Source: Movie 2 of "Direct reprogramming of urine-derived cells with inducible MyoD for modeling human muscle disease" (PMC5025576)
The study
The authors grow cells isolated from human urine, give them a lentivirus carrying a tamoxifen-inducible form of the muscle transcription factor MyoD (iMyoD), switch it on with 4-hydroxytamoxifen (2.5 µM, 24–48 h) and culture them in differentiation medium on collagen I under a Matrigel overlay. They then test how far the cells take on muscle features.

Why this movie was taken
It is part of the examination of long-term cultures, at 28 and 35 days of differentiation. It is a single transmitted-light view of living cells, with no fluorescent marker, so colour carries no information. The paper calls the elongated cells myotubes. No stimulus during filming is described. Not stated for this file: the cell line (control lines 2 and 11 are the ones discussed in this section), which of the two days, the magnification and the real frame interval. There is no printed clock or scale bar.

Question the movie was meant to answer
What, if anything, do the cells in this field do on their own during the recording, and which cells are involved?

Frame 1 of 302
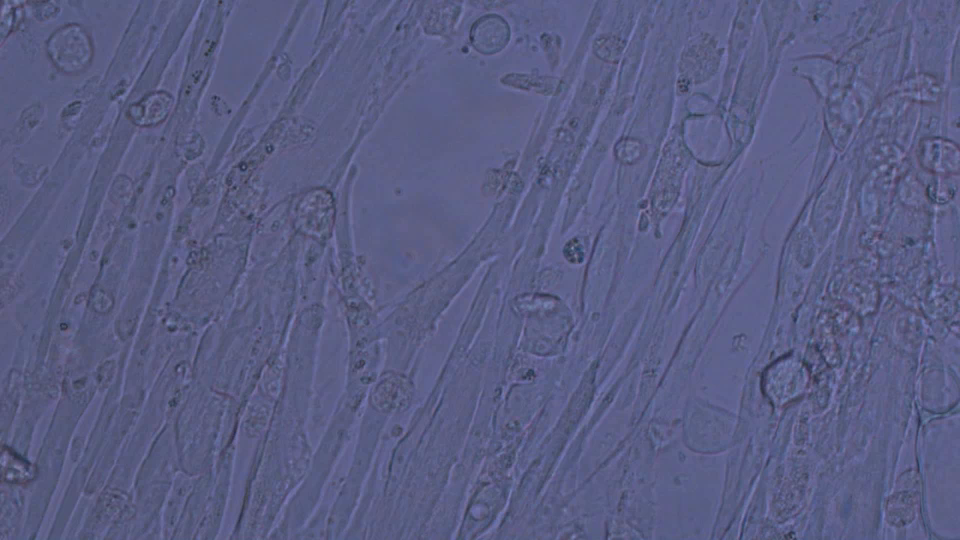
Urine-derived cells pushed toward muscle by iMyoD have settled here into a sheet of long, slender cells, most lying along one shared axis, as myotubes in culture typically do. In such systems 4-hydroxytamoxifen lets the inducible MyoD act in the nucleus, where it starts the muscle programme: myogenin, sarcomere proteins, calcium-handling machinery and, often, cell fusion. In mature muscle, membrane depolarization triggers calcium release from the sarcoplasmic reticulum, and actin and myosin shorten the cell; cultured myotubes can sometimes do this without a nerve. The recording therefore asks whether any of these cells have assembled enough of that chain to move on their own, and whether movement is a quick, reversible twitch, slow crawling or passive tugging by neighbours.

For now the elongated cells look intact and anchored, probably helped by the collagen and Matrigel. Around a cell-free gap, one broad cell spans the lower edge in a taut-looking curve, and a slender process ends bluntly beside a rounded, granular cell. Rounded and vacuolated bodies and granular clusters among the myotubes are probably dying or undifferentiated cells and debris, common in long cultures. Neither striations nor nuclei can be counted reliably here, so shape alone proves neither sarcomeres nor fusion, and one still frame cannot reveal contraction.

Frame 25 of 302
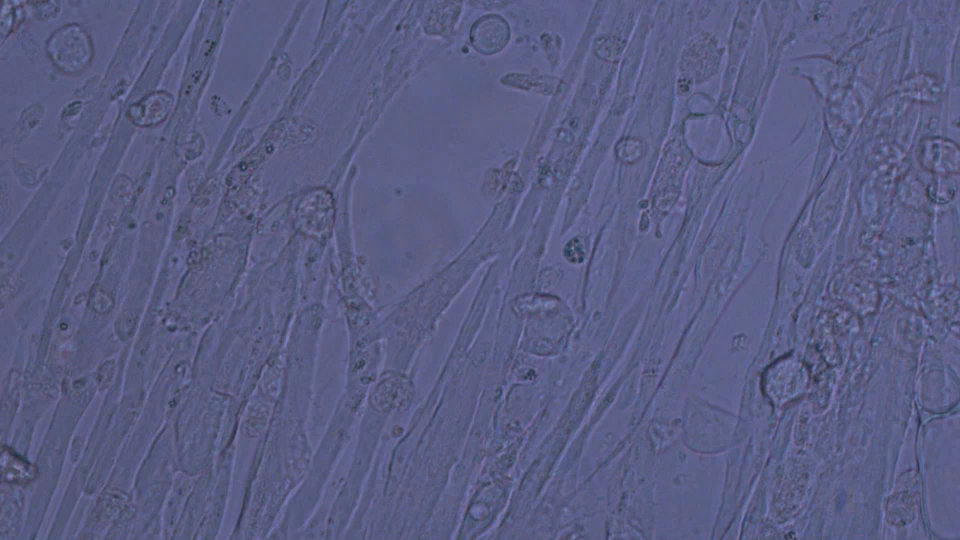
One bundle of myotubes, running beside the vacuolated body between the forked granular cell and the lower edge of the sheet, relaxes and then pulls again. From about frame 8 the long cells here slide back, halfway by frame 11 and almost fully by frame 24. The vacuolated body, the dark granular body and the large ring-shaped body ride with them. At frame 25 the same structures jump the other way, toward their starting positions, so frame 1 probably caught the bundle already shortened.

The broad cell at the gap and the rounded granular cells do not move, so neither stage drift nor whole-field focus explains this. A fast pull after a slower, decelerating return is what a muscle twitch looks like: released calcium lets myosin pull abruptly, then calcium is pumped away and stretched matrix and neighbours restore the length. Calcium and sarcomeres are inferred, since nothing here reports them. The rest of the sheet stays still, without crawling or detachment.

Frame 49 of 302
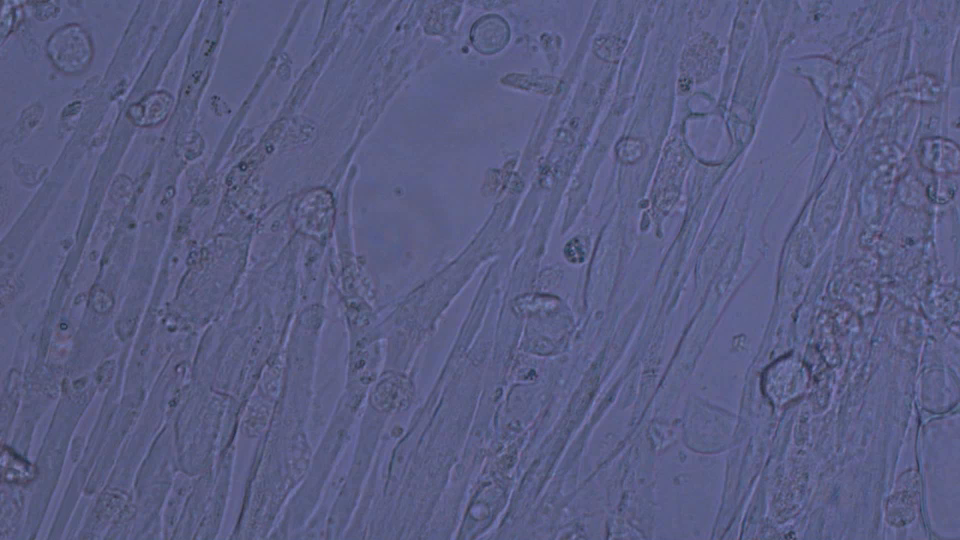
The bundle beside the vacuolated body completes the pull it had begun, holds it briefly and relaxes. The cells reach full displacement by frame 27, stay there to about frame 31, are halfway back by frame 38 and have nearly settled by frame 49. The cell edge just beside the vacuolated body moves most, by less than a fifth of a myotube's width, and the ring-shaped body moves about a third as far. The broad cell along the gap stays put.

The bodies come back along almost the same path, which argues for elastic recoil after active shortening and against crawling or permanent remodelling. The slow tail of the return probably mixes falling calcium with viscous recoil of cells and Matrigel. The ring-shaped and forked bodies slide along the cells toward the vacuolated body, so the strongest shortening probably lies beside or just beyond that body, with the rest of the bundle dragged. The broad cell's curve reflects steady tension and takes no part in the twitch.

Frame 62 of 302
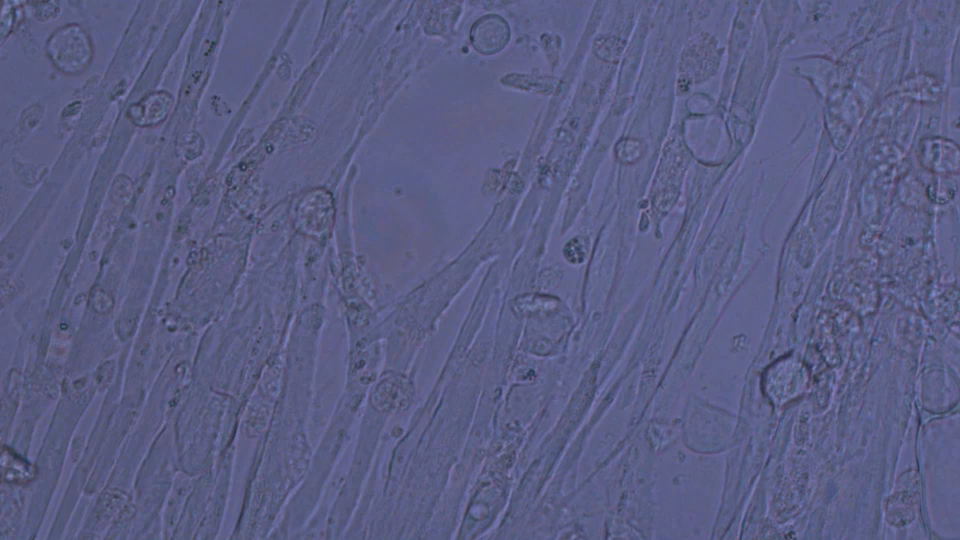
The bundle beside the vacuolated body twitches a third time. It rests until frame 52, then most of the displacement appears in a single step at frame 53 and is complete by frame 56. The cells hold this shortened position for about five frames and begin to let go at frames 61–62. The dark granular body, the vacuolated body and the forked and ring-shaped bodies all shift together, while the broad cell along the gap stays still.

The onset comes 28 frames after the previous one, and the size is about the same, so this looks like a repeating, nearly all-or-none event, as expected if a membrane action potential releases calcium along the whole myotube at once. Rat myotubes in culture do fire action potentials spontaneously as they contract (PMC5095645), but whether these cells fire them is not visible here. The passive bodies are useful markers of the pull and are probably not contracting themselves.

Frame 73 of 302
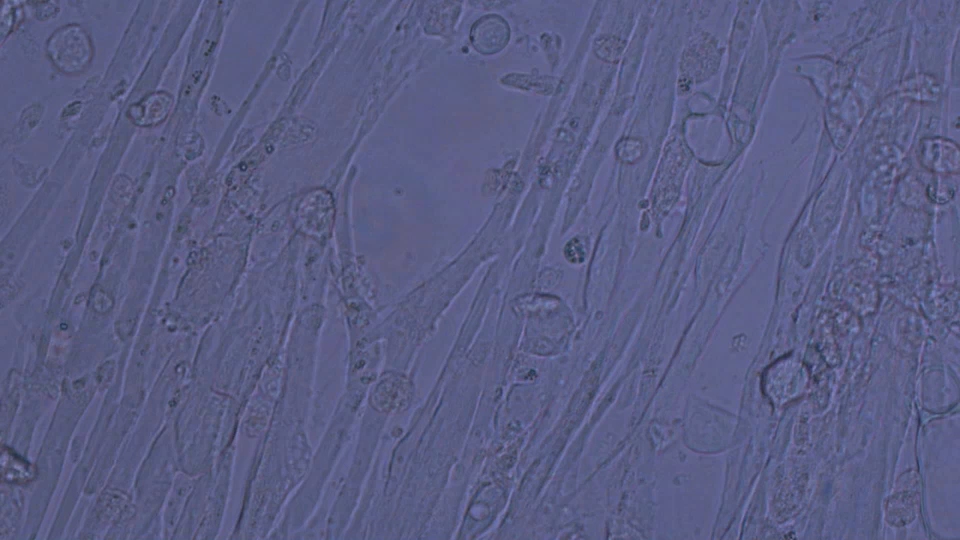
The bundle beside the vacuolated body relaxes from its third twitch. Most of the return comes at once, around frame 63, and the remainder fades gradually up to frame 73, with no new pull. The vacuolated body, the dark granular body and the small bodies on the long cells drift back with the cells, while the broad cell bordering the gap keeps its curve and its notched margin.

This two-part recovery suits calcium reuptake into the sarcoplasmic reticulum followed by slow recoil of matrix and attached neighbours. The cells remain anchored at both ends of the bundle, so each shortening is taken up locally as stretch and compression instead of tearing adhesions. Neighbouring long cells outside the bundle show no twitch of their own, so they are either unexcited or unable to contract; their stillness cannot tell which.

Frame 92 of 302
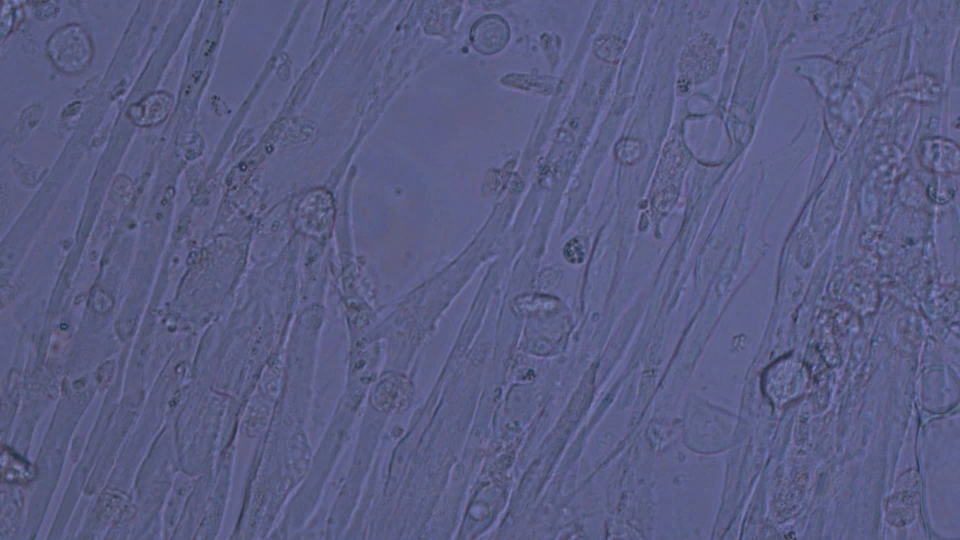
The bundle beside the vacuolated body rests for most of this interval and then twitches for the fourth time. Its cells creep the last small distance to their resting position, stay there to frame 86, and jump at frame 87, reaching full displacement by frame 89 and holding it at frame 92. The vacuolated body, the dark granular body and the forked and ring-shaped bodies shift with them; the broad cell and the blunt process at the gap do not.

The gap since the last onset is 34 frames, somewhat longer than before, so the rhythm is roughly regular without being clocklike. A myotube that slowly depolarizes to threshold, fires and recovers would behave this way, and so would one whose calcium stores release periodically; the movement alone cannot separate them. The near-identical size of each pull suggests that the same cell or cells are recruited every time.

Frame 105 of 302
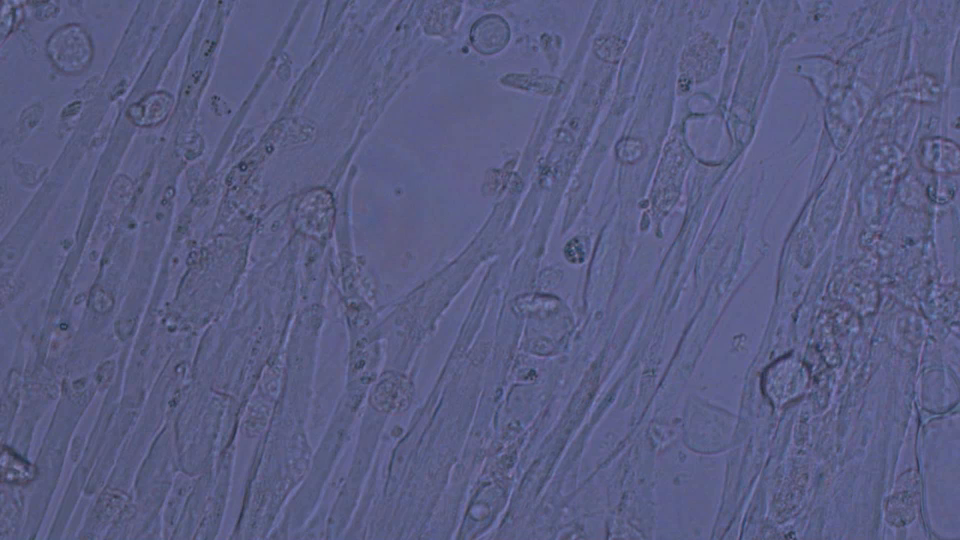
The bundle beside the vacuolated body relaxes from its fourth twitch. The cells begin to let go at frame 94, are about halfway back by frame 97, and cover most of the rest by frame 105. The vacuolated body, the dark granular body and the ring-shaped body return with them, while the broad cell at the gap and its granular neighbour stay put.

The recovery again takes several times longer than the onset. In muscle, shortening follows calcium release within milliseconds, whereas relaxation has to wait for calcium to be pumped back and for cross-bridges to let go, and here matrix and passive neighbours probably slow the recoil further. Passive recoil after a bump would not keep repeating with the same size and place, so spontaneous contraction of one or a few myotubes in this bundle is now well supported. The sheet elsewhere shows no crawling or detachment.

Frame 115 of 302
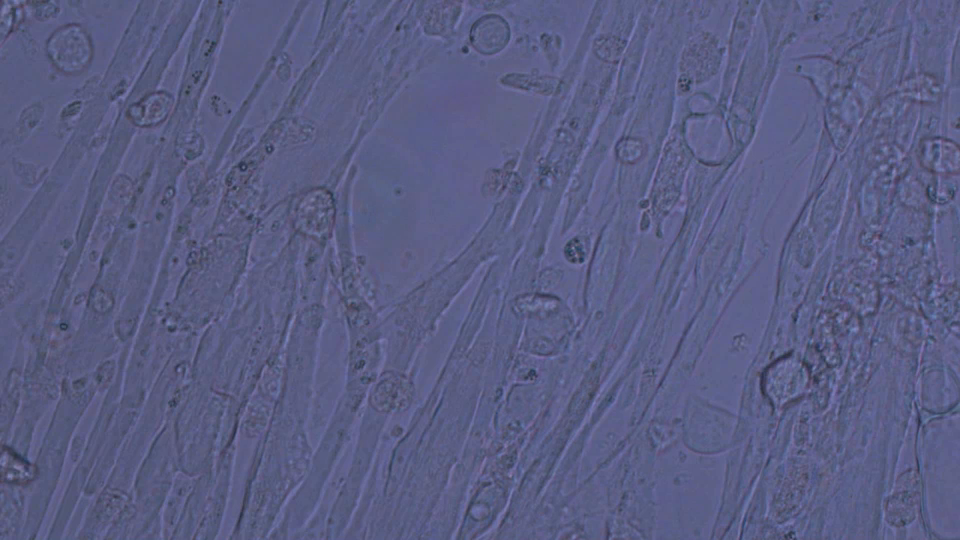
The myotubes rest between twitches. In the bundle beside the vacuolated body, the cells only finish the slow tail of their last relaxation, and the vacuolated body, the dark granular body and the bodies beyond them settle with them. Around the gap, the broad cell, the blunt process and its granular neighbour keep their outlines and contacts; only the cell-free background there varies faintly, which is not cell movement.

This pause is part of the cycle. The bundle has so far stayed quiet for some 10 to 20 frames before each new pull, probably the time needed for calcium to be cleared and the membrane to approach threshold again. The cells come back close to their earlier resting position each time, so the contractions leave no obvious net shortening or loosening of their adhesions.

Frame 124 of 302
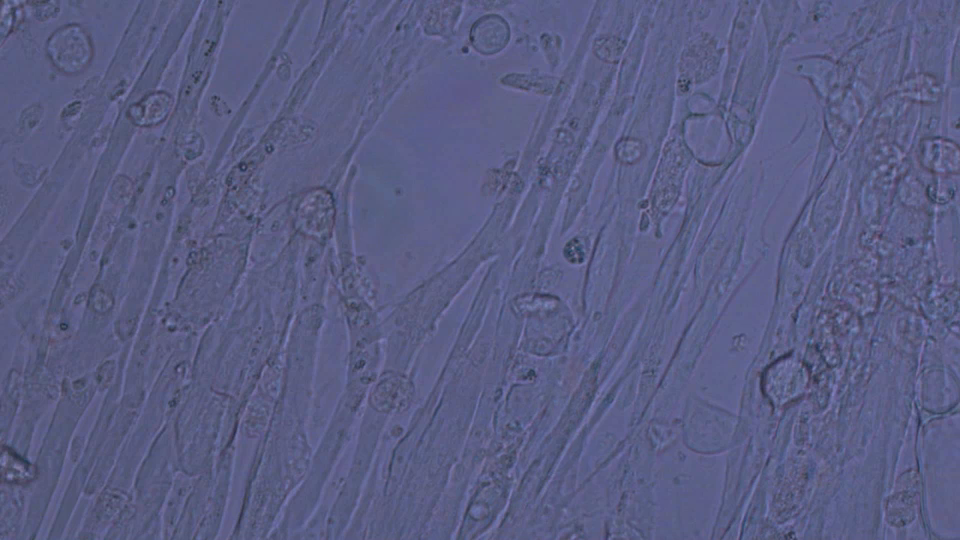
The bundle beside the vacuolated body twitches for the fifth time. It is still at rest at frame 116, and by frame 117 the cells have already made most of their movement in a single step. They peak around frame 120 and are letting go by frame 124. The vacuolated body, the dark granular body and the small clusters on the long cells are carried with them, while the broad cell at the gap keeps its curve and attachments.

So abrupt an onset is hard to explain by creep, crawling or osmotic swelling and suits a whole myotube being activated at once. It comes 30 frames after the previous onset, which keeps the rhythm roughly regular. No stimulus is described, so the drive is probably intrinsic to these cells. The silent neighbours move, if at all, only where they touch the bundle.

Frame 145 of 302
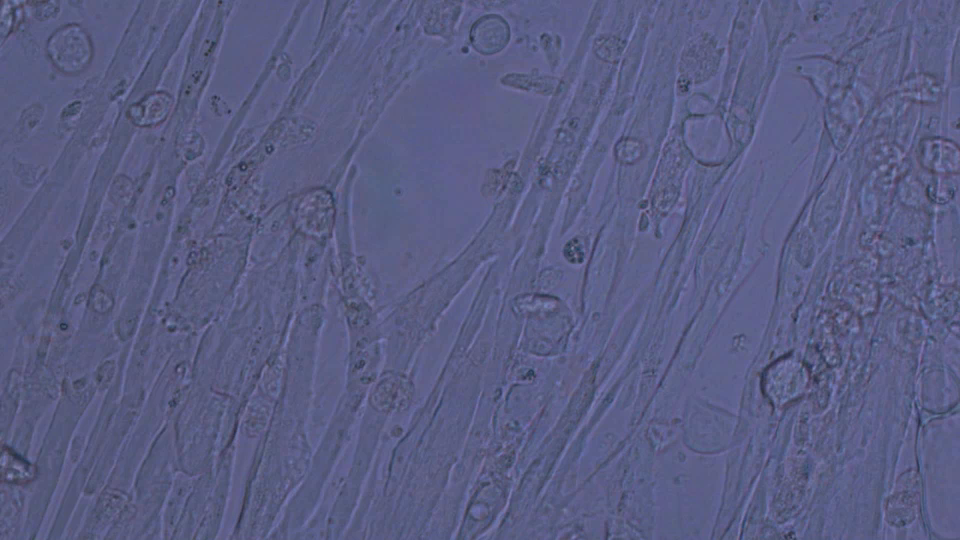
The bundle beside the vacuolated body relaxes, rests and twitches again, its sixth pull. The return from the fifth twitch is about halfway done by frame 127 and has nearly finished by frame 138. At frame 143 the cells jump once more, and they are still shortened at frame 145. The dark granular body, the vacuolated body below it and the clusters on the long cells follow the bundle both ways, while the broad cell keeps its curve and notched margin.

This interval holds almost a full cycle, and its interval of 26 frames is the shortest yet, so the firing is rhythmic but variable. Intrinsic pacing by the membrane or by the calcium stores would allow such variation. As the midpoint nears, no second independent centre of contraction has appeared, so the ability or readiness to fire seems confined to this bundle.

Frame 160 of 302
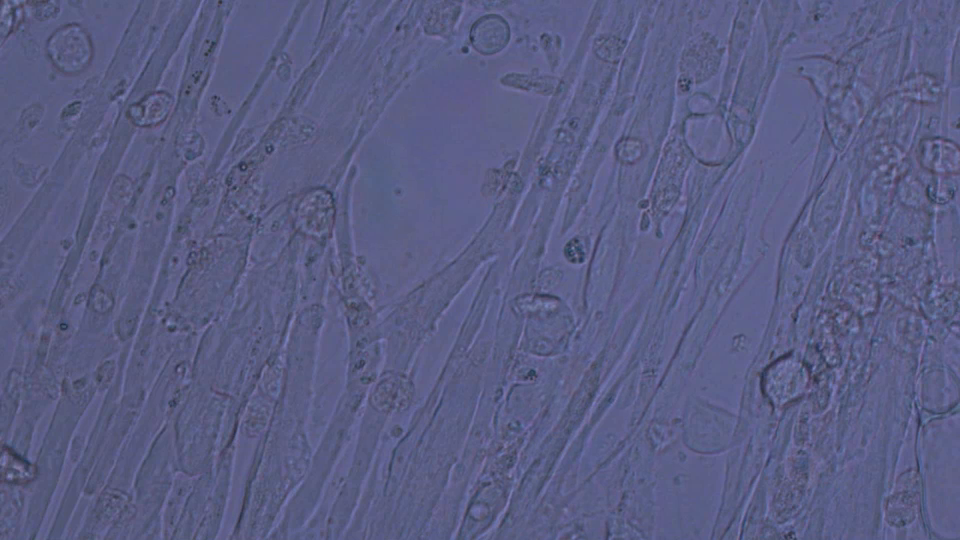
The bundle beside the vacuolated body reaches the peak of its sixth twitch and relaxes. The cells shorten a little further up to about frame 147, hold until frame 150, are about halfway back by frame 154 and are close to rest at frame 160. The dark granular body and the vacuolated body move with the long cells alongside. The broad cell's gap-facing edge and notched margin hold, so the force is used up before it reaches that side of the sheet.

The second small step at the start of this pull could mean that a neighbouring myotube joined in late or that one cell was still building tension; coarse sampling, with many repeated images, could also split one rise in two. Active shortening is the best reading of the movement, but separating an action potential from spontaneous store release would need a voltage or calcium reporter, and neither is described for this movie.

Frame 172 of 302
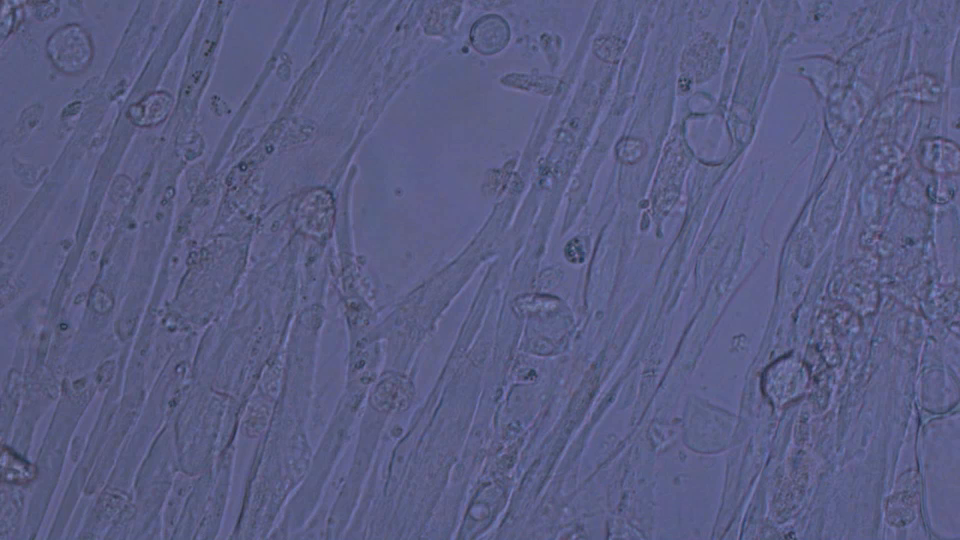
The myotubes are between twitches, and the bundle beside the vacuolated body only eases the last small distance to its resting position. At the gap, the blunt-ended process keeps its distance from the rounded granular cell, and the thin strand running past that cell neither bends nor slackens, so nothing is visibly pulling on this junction. The dark granular and vacuolated bodies settle slowly with the long cells.

This slow final approach to rest is probably the viscous recoil of stretched cells and Matrigel after calcium has fallen, though a little leftover cross-bridge tension would look the same. Six pulls with the same place, shape and size lie behind this pause, so it reads as recovery in a rhythmic cell, and stillness elsewhere in the sheet still cannot tell an unexcited myotube from one that lacks calcium coupling or sarcomeres.

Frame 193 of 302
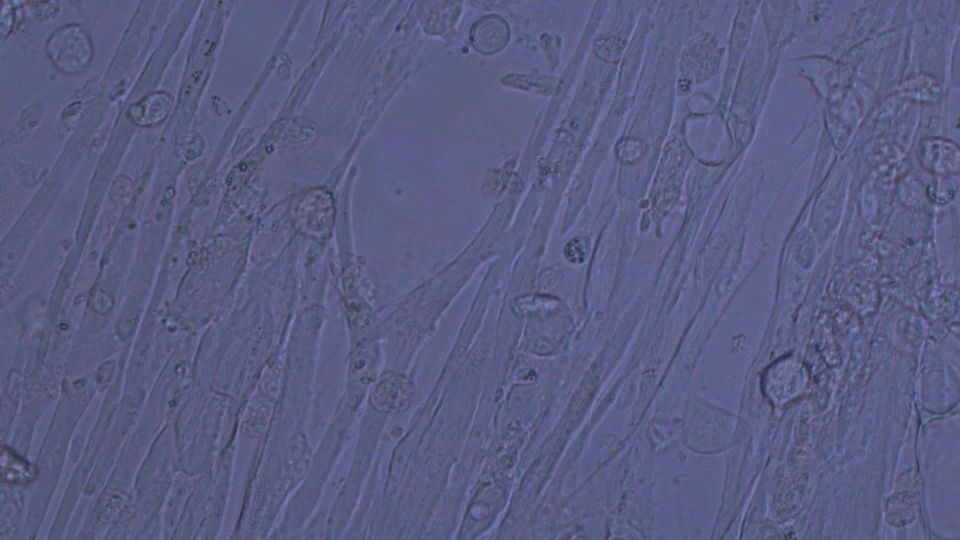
The bundle beside the vacuolated body twitches for the seventh time and relaxes. A small preliminary pull, about a fifth of full size, appears at frame 174; the main jump follows at frame 177 and peaks around frames 179–181. The cells are well over halfway back by frame 187 and nearly at rest by frame 193. The dark granular body and the capped vacuolated body move with them, while the broad cell along the gap, its forked junction and the round granular cell below it stay put.

The early small step is interesting because it lies in the same cells. A local calcium release or partial activation that then triggers the full response could produce it, as could one myotube firing slightly before its neighbour; both are guesses. The unmoved broad cell shows that force dies away over a short distance across the sheet, probably because adhesions and matrix take up the load.

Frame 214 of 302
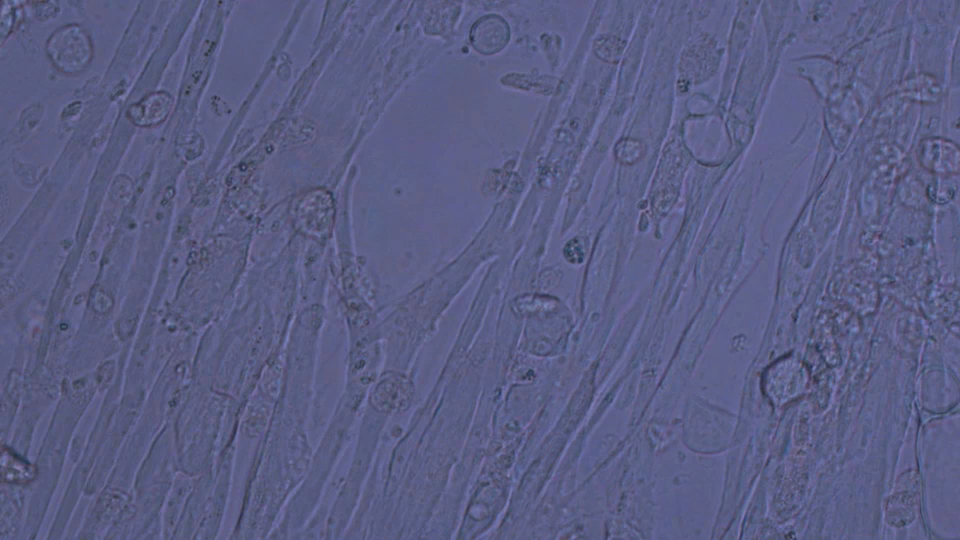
The bundle beside the vacuolated body rests for most of this interval and then begins its eighth twitch. The cells stay at their resting position to frame 209, make a partial pull at frames 210–212 and reach full displacement at frame 213. The vacuolated body and the small bodies on the neighbouring long cells shift slightly toward the gap side. The spindle-shaped stretch just beyond the vacuolated body slides with them, its near end looking darker and sharper. The broad cell, its forked junction and the round granular cell stay put.

The cells closest to the vacuolated body move two to three times as far as the ring-shaped body upstream, and the movement fades toward the lower edge. The shortening is therefore probably strongest beside and just beyond the vacuolated body, with the upstream stretch being pulled lengthwise. The onset comes about 36 frames after the last, so the cycle may be lengthening a little.

